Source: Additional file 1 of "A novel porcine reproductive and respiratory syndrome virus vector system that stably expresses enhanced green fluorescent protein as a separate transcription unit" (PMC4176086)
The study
The authors assemble the full genome of a highly pathogenic PRRSV strain (SD16) in a bacterial artificial chromosome. They insert an EGFP gene between the N gene and the 3'-UTR, with its own copy of a viral transcription regulatory sequence (TRS6), and test the resulting virus in cell culture.

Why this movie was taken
To test whether the EGFP-tagged virus is useful for real-time imaging of infection. Marc-145 cells (a monkey kidney line) in a 35 mm dish were infected at an MOI of 0.01 according to the caption (the results text says 0.1), and the medium was replaced 1 h later. Green is EGFP encoded by the virus; uninfected cells carry no label. The two frames supplied show a single fluorescence panel; phase contrast was also recorded, but whether it appears in the file is unsure. Images were taken every 15 min from 1 h post infection for 3 days, at 37 °C and 5% CO2, played at six frames per second. Ten positions were filmed; which are shown is not stated. No clock is visible in these frames. Scale bar 100 µm.

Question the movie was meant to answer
When and where does green signal appear in the cell layer, and how does its distribution change over time?

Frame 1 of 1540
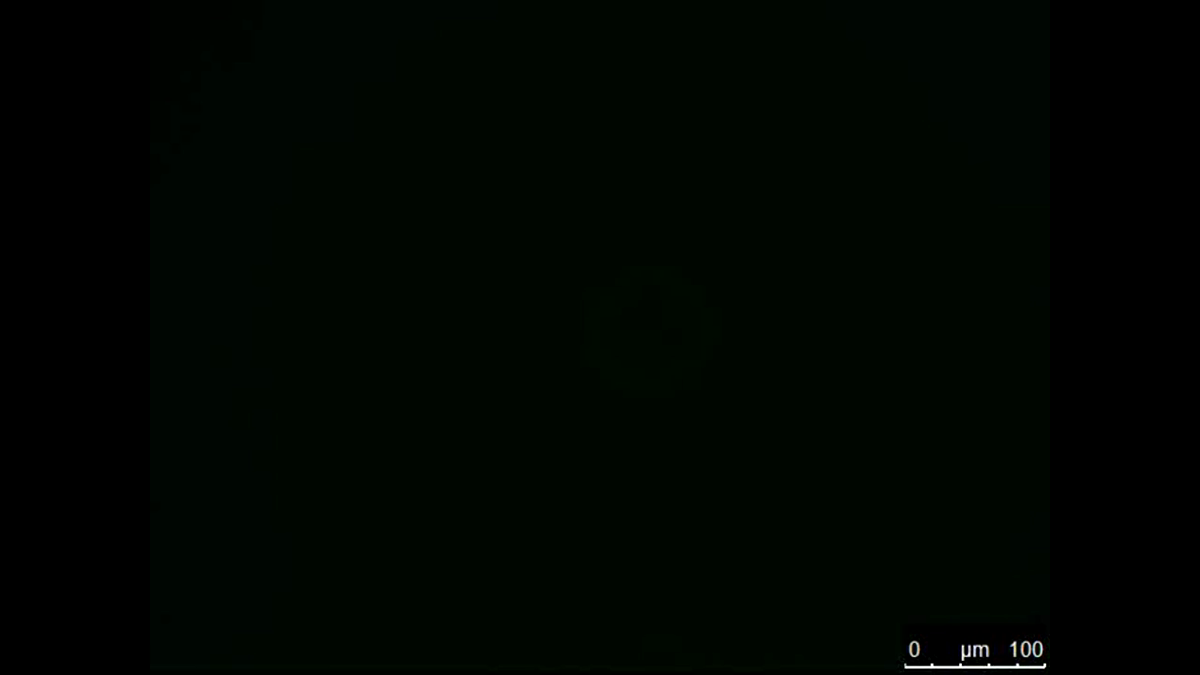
The system is a layer of Marc-145 monkey kidney cells given a small dose of PRRSV, an arterivirus with a positive-strand RNA genome. From other work, the virus enters these cells by endocytosis with the help of CD163, releases its genome into the cytoplasm and translates its replicase directly. The replicase then copies the genome and, by jumping between transcription regulatory sequences, makes a nested set of subgenomic mRNAs. Here EGFP has its own TRS6 copy, so it should be translated from an extra subgenomic mRNA. EGFP therefore reports active viral RNA synthesis and translation in a cell, not the mere presence of a particle. At an MOI of 0.01 to 0.1, only about 1 to 10% of cells should be infected at first, leaving most as targets for progeny virus, so the movie can test how infection spreads.

At this first time point, presumably about 1 h after infection, no cell has detectable EGFP: even strong brightening shows only weak background. The faint ring, nearly 100 µm wide, is too large for a typical single Marc-145 cell and is probably optical. Any infected cells are probably still in entry, uncoating or early replicase synthesis. Unlabelled cells are invisible here, so the layer's density and health cannot be judged.

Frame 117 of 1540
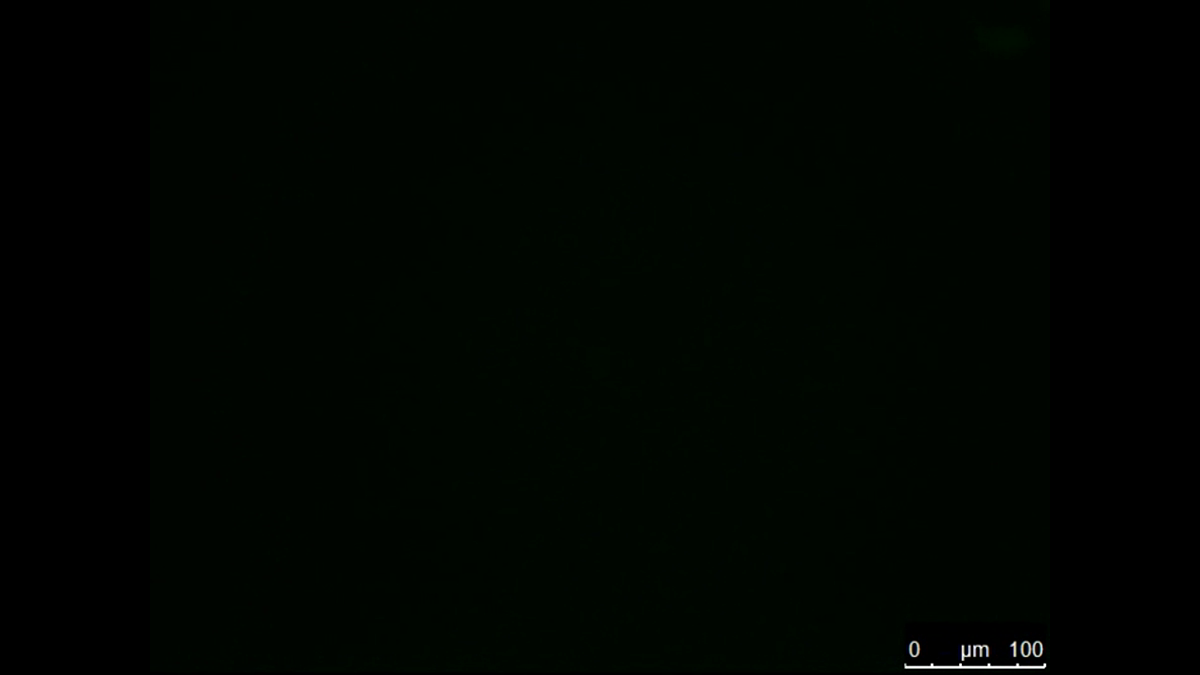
Almost all of the layer still shows no detectable EGFP, so viral expression remains below detection in most or all infected cells. If the frames evenly span the three days, this is roughly 6 to 7 h after infection. In other PRRSV work, subgenomic mRNAs are only starting to accumulate around then, and EGFP must also be translated and mature.

The exception is one weak source about 40 µm across, roughly the size of a spread cell. It came in from the edge of the field and shifted inward by tens of micrometres over several hours, slow enough for a crawling cell, though stage drift could do the same. It may be a first infected cell, but it was already partly visible at about 2 h, which is very early for EGFP made by the virus. An autofluorescent dying cell or debris is therefore at least as likely. Steady brightening would favour infection. The loss of the earlier ring supports its being optical.

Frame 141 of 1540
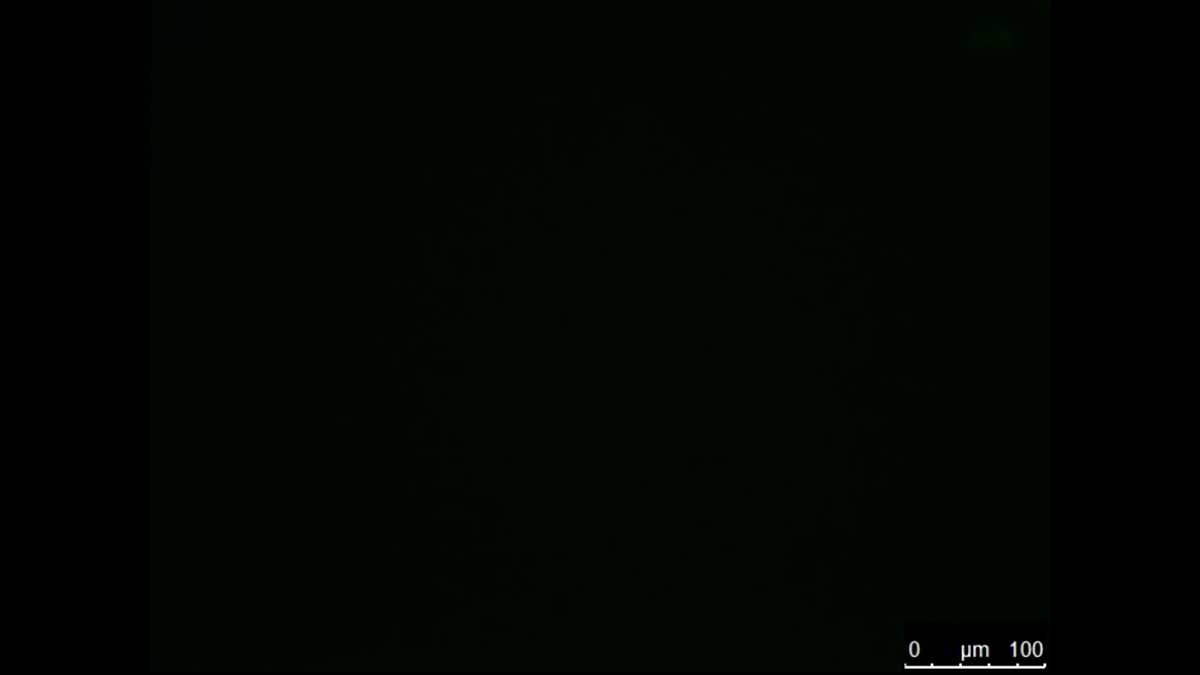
Over a little more than an hour, to about 8 h after infection at one image every 15 min, no new cell in the interior of the field rises above background. The layer therefore still shows no detectable spread. This fits an infection whose few founder cells are still building up replicase and subgenomic mRNA, with too little mature EGFP to see; uninfected cells would look the same. The broad central glow flickers as a whole and follows no cell outlines, so it is not viral expression.

The single weak source persists, about 40 µm long, and has shifted only several micrometres, within reach of a slowly crawling cell or stage drift. It looks slightly more compact, which video compression could explain, and its total signal rises by only about 10%, too little to be convincing this close to background. An early infected cell and an autofluorescent dying cell or debris therefore both remain possible. A second faint signal, cut off by the field edge beside it, cannot yet be identified.

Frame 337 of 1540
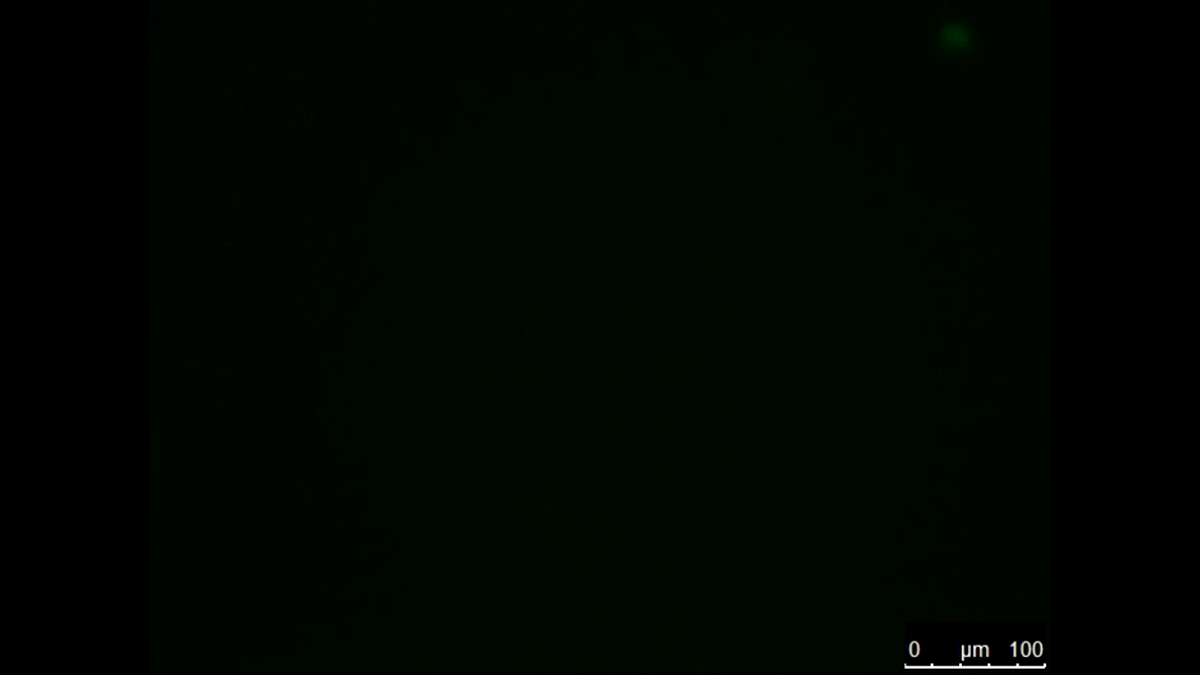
The weak source now behaves like a living, infected cell making EGFP, with infection moving into strong viral gene expression by about 17 to 18 h at one image every 15 min. It stays elongated and dim at first, then brightens progressively over the second half of the interval as it tapers and finally rounds to about 20 µm, having crept roughly 30 µm inward. Rounding concentrates the signal, but the cell's total signal also about doubles, so EGFP is accumulating, probably from subgenomic mRNA. This makes debris less likely than I suggested, although its signal at about 2 h remains unexplained. Rounding could mean division or early cytopathic effect; re-spreading or two daughters would indicate division.

Two very faint patches have also just appeared, one spindle-shaped and about 60 µm long. They lie roughly 130 and 450 µm from the bright cell, so they are probably independent, slower founder cells rather than neighbours infected by it, if they persist. No cluster around the first cell yet shows local spread.

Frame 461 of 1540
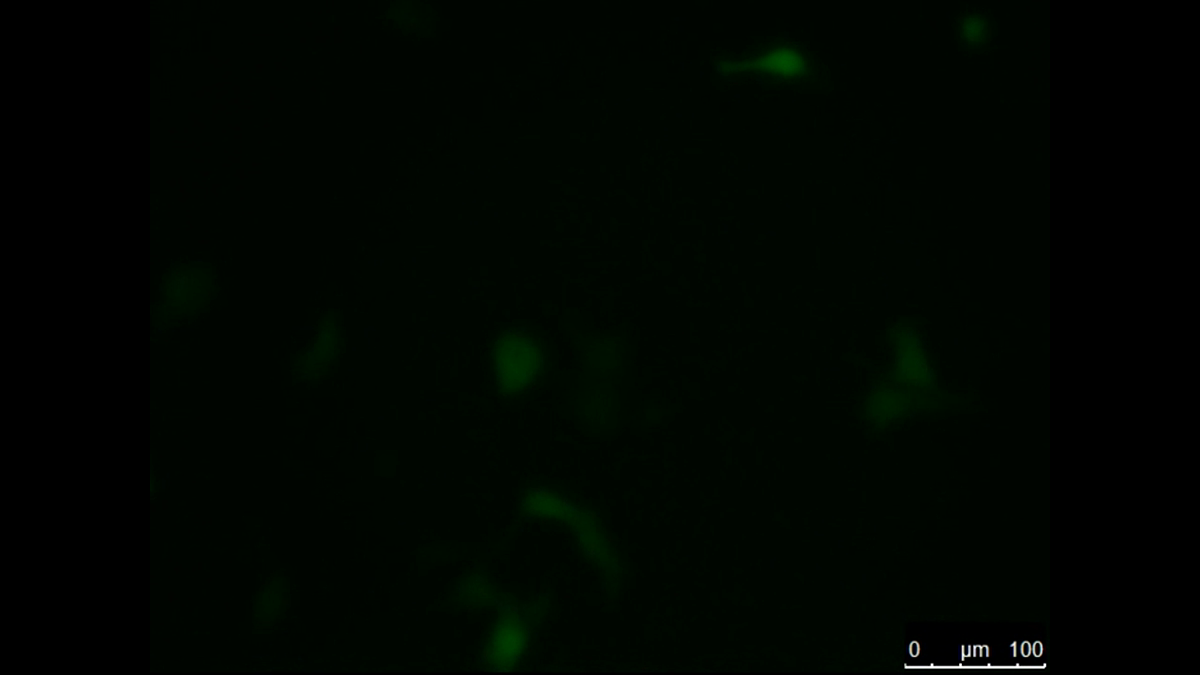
Viral gene expression is now switching on across the layer: about a dozen or more cells carry EGFP by roughly 24 h, at one image every 15 min. Both faint patches persisted and brightened, confirming them as expressing cells. One contracted into a compact body with a trailing tail, while the spindle-shaped cell thinned and curved. Most new cells became detectable after about 20 h and then brightened over only a few hours, as expected if viral RNA amplification feeds EGFP accumulation.

New cells are scattered, with a loose group near the curved cell but none crowding the first cell. In a confluent layer they would be only a few percent of cells, which matches the random primary phase described in Marc-145 cells up to about 20 to 22 h (PMC1635561), so asynchronous founders could explain them. Second-round infection by released virus is also possible, since PRRSV progeny typically appear within about 12 h.

The first cell stayed small and round for about 6 h without brightening, re-spreading or dividing, which favours cytopathic effect over mitosis.

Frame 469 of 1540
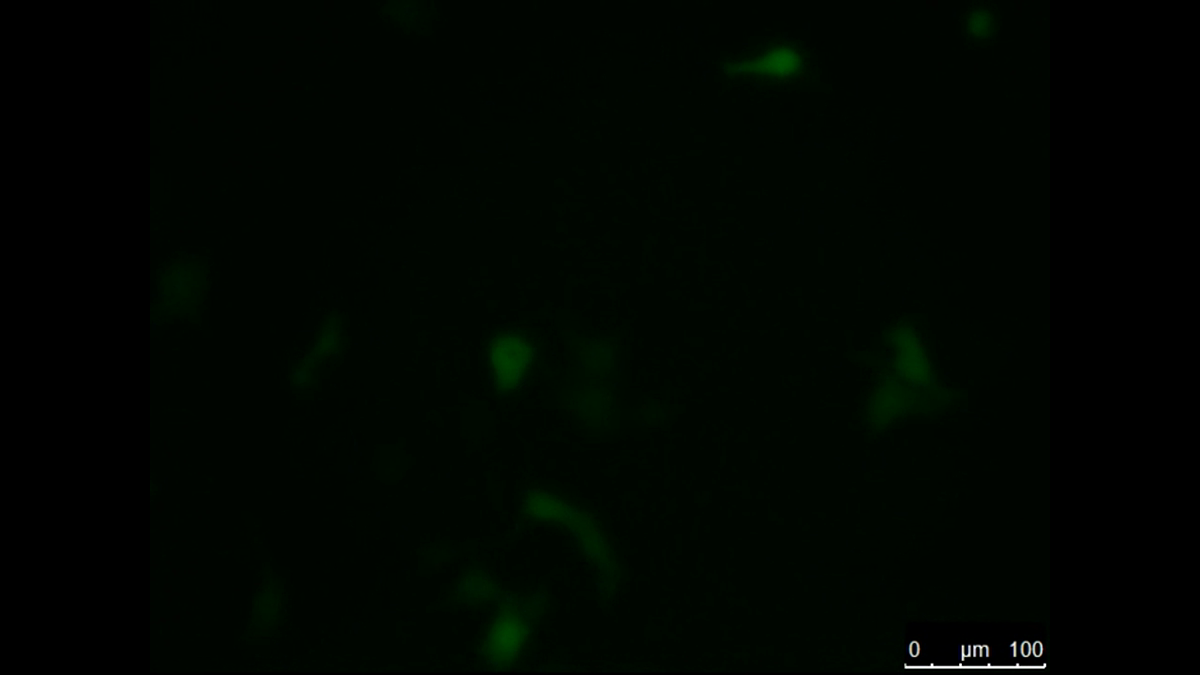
The infected cells keep remodelling their shape while viral expression changes little. Only one imaging step, 15 min, has passed, and no new cell clearly rises above background. That is too short for much more EGFP to be made and mature, so the stable count of expressing cells says little about spread.

The compact cell near the centre of the field narrows at one end into a teardrop, and a dimmer spot, roughly 10 µm across, becomes clearer in its wider part. Free EGFP normally fills both cytoplasm and nucleus, so the spot is probably a vacuole or another compartment that excludes it, though uneven cell thickness could look the same. A fainter cell to its left draws out into a thin strand with two thicker ends, while the pair at the far side brightens slightly without the lower cell spreading. Such changes show active cytoskeletons and shifting adhesion; alone they do not prove cytopathic effect. The first cell remains round and undivided.

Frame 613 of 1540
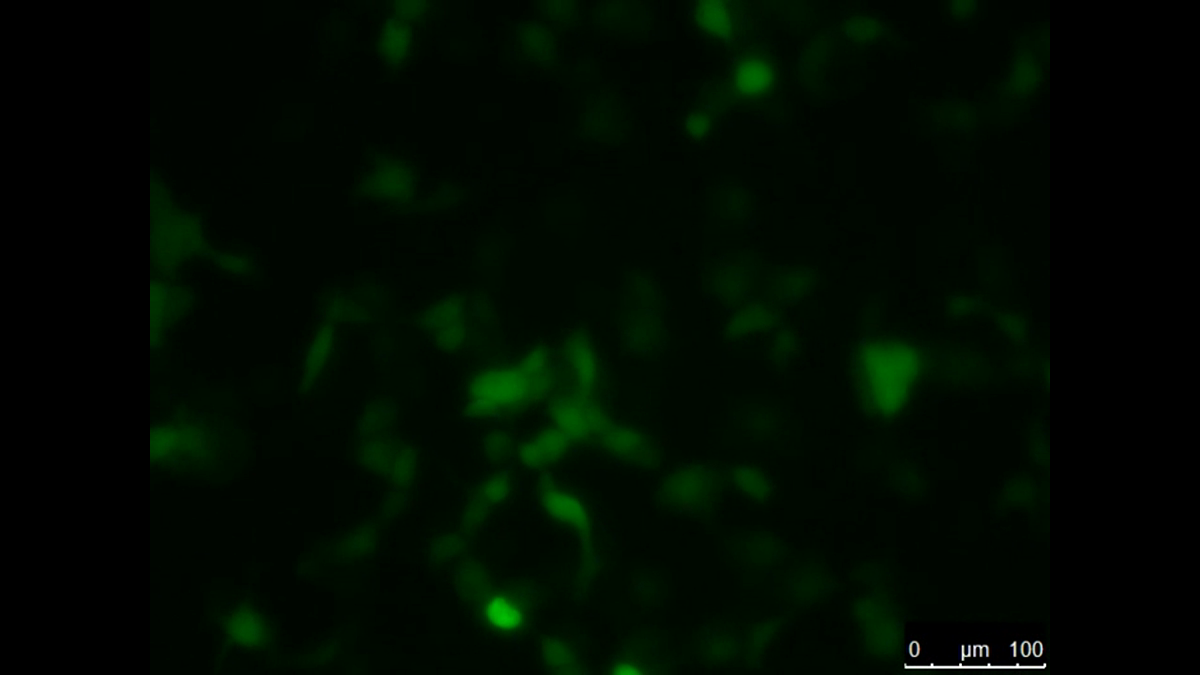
Infection is now spreading through the layer: expressing cells rise from roughly a dozen to more than 70 by about 31 h, at one image every 15 min. New cells appear dim, mostly beside the teardrop and curved cells at first, then across most of the layer, with many appearing late in the interval. This pattern and timing favour second-round infection over late founders alone, and match the secondary clusters described in Marc-145 cells after about 22 h (PMC1635561). Progeny from early cells probably infects neighbours first, while virus in the liquid medium seeds distant cells; direct cell-to-cell transfer, reported for PRRSV in this cell line, could also contribute.

Older cells keep accumulating EGFP as they contract. The tailed cell loses its tail and rounds to about 25 µm, and the far-side pair draws into one compact mass; overlap or fusion cannot be distinguished. The rounding fits early cytopathic effect, though no cell clearly lyses. The teardrop's dim spot disappears after about 2 to 3 h, making a stable vacuole less likely. The first cell has slipped to the field edge and largely out of view, and few new cells surround it, so it was not this spread's main source.

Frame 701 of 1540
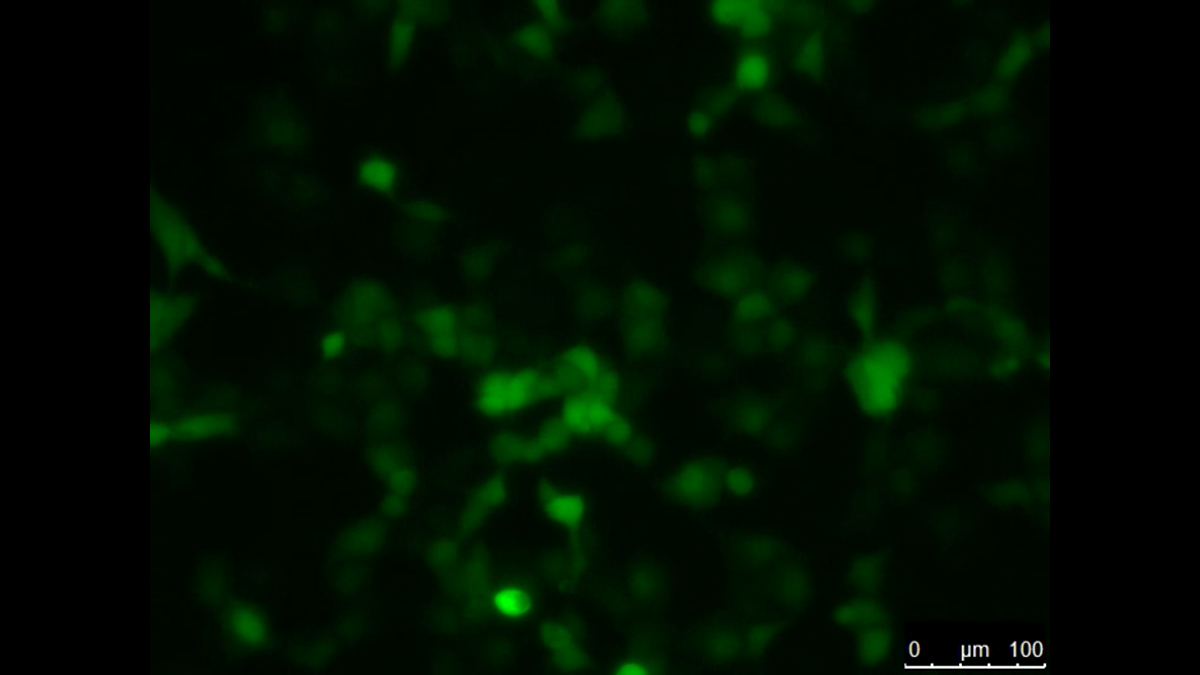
Two stages of infection now run side by side: newly infected cells switch on EGFP while earlier ones pull in and round up, by about 36 h at one image every 15 min. Over roughly 4.5 h, some 50 to 65 faint cells emerge and brighten gradually beside and between existing ones, lengthening chains and filling patches. This strengthens the case for local spread by progeny virus, though some distant new cells still fit virus carried in the medium.

A spindle cell left of the central group shortens from about 50 to 20 µm, another cell above it compacts into a bright body, and the curved cell gathers its contents into a compact body but keeps a thin tail. The central group becomes a knot of distinct lobes, favouring contracting neighbours over a uniform syncytium. Contraction concentrates EGFP, so not all local brightening means new synthesis, but the field's total signal also nearly doubles. The already rounded bright cells keep their signal, so their membranes probably remain largely intact, without visible lysis. Dark areas could hold uninfected cells or gaps.

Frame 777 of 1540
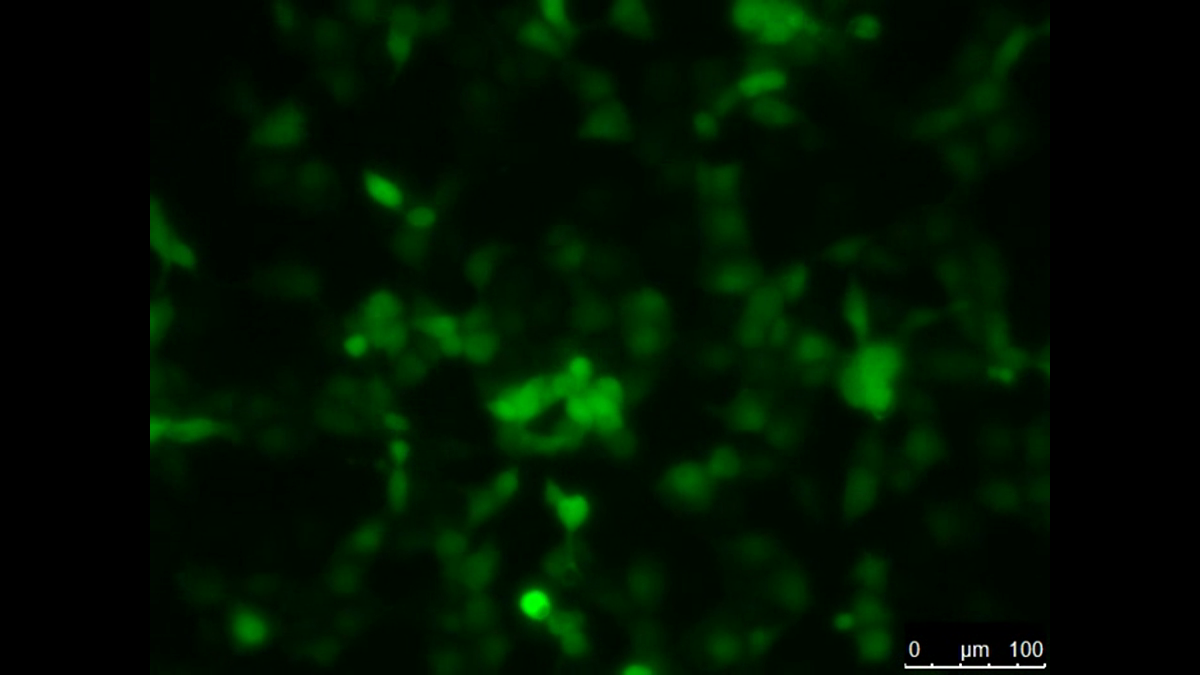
Infection keeps filling in the layer while the first possible sign of cell death appears, by about 40 h at one image every 15 min. About 20 faint cells brighten gradually, including a broad cell toward the upper left and several below and left of the large compact mass. They lie among cells already expressing EGFP, consistent with continued local spread.

Left of the central knot, a chain of infected cells contracts, turns ragged with faint specks beside it, then separates into small beads about 10 to 15 µm wide. This resembles blebbing and apoptotic fragmentation, and caspases are known to be active by 24 to 48 h in PRRSV-infected Marc-145 cells (PMC4911139), though separating neighbours cannot be excluded without a death marker. The knot's lower chain draws into an arc around a dark space, and a small round body emerges on top.

Two compact bright cells elongate again, so I read compaction too readily as cytopathic effect: it can be partly reversible. The brightest cell stays round and keeps strong EGFP, arguing against lysis so far, although it now saturates the recording, so a small loss would be hidden.

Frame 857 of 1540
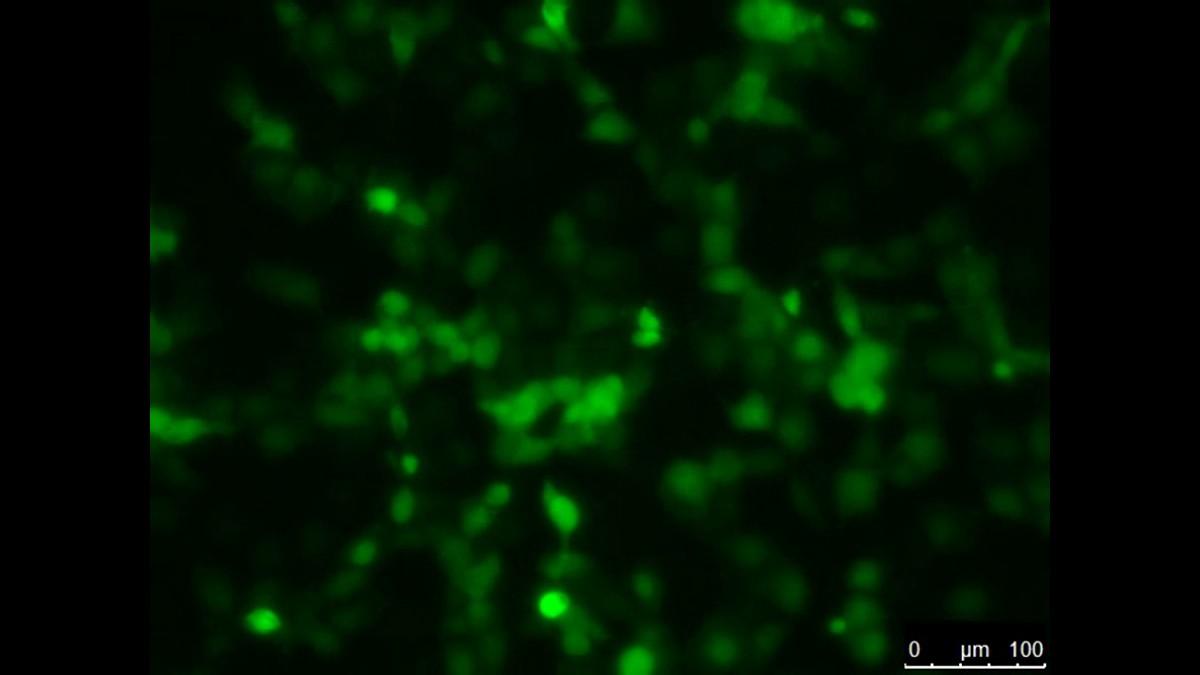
Cell damage is becoming clearer in the layer, while new infection adds only a few faint cells, by about 44 h at one image every 15 min. The field's total EGFP still rises by about a sixth, so cells already infected probably keep making it. In a dim pair just above and right of the central knot, the lower cell collapses within about 45 min into a small bright body. Its neighbour follows roughly 2.5 h later, breaking up raggedly, and together they leave bright lobes about 10 to 15 µm across. Another small, bright body condenses farther right. Abrupt shrinkage, irregular lobes and retained EGFP fit apoptosis with mostly intact membranes better than lysis or mitosis, though no death marker confirms it. These cells were not among the brightest, so EGFP level alone does not predict collapse.

The brightest round cell still keeps a strong signal, saturating the recording. In the knot, the small round body disappears into the mass and the lower arc broadens, suggesting respreading or rearrangement. The beads left of it persist as smooth, separate bodies, so my earlier apoptotic reading there is weaker; they may be small contracted cells.

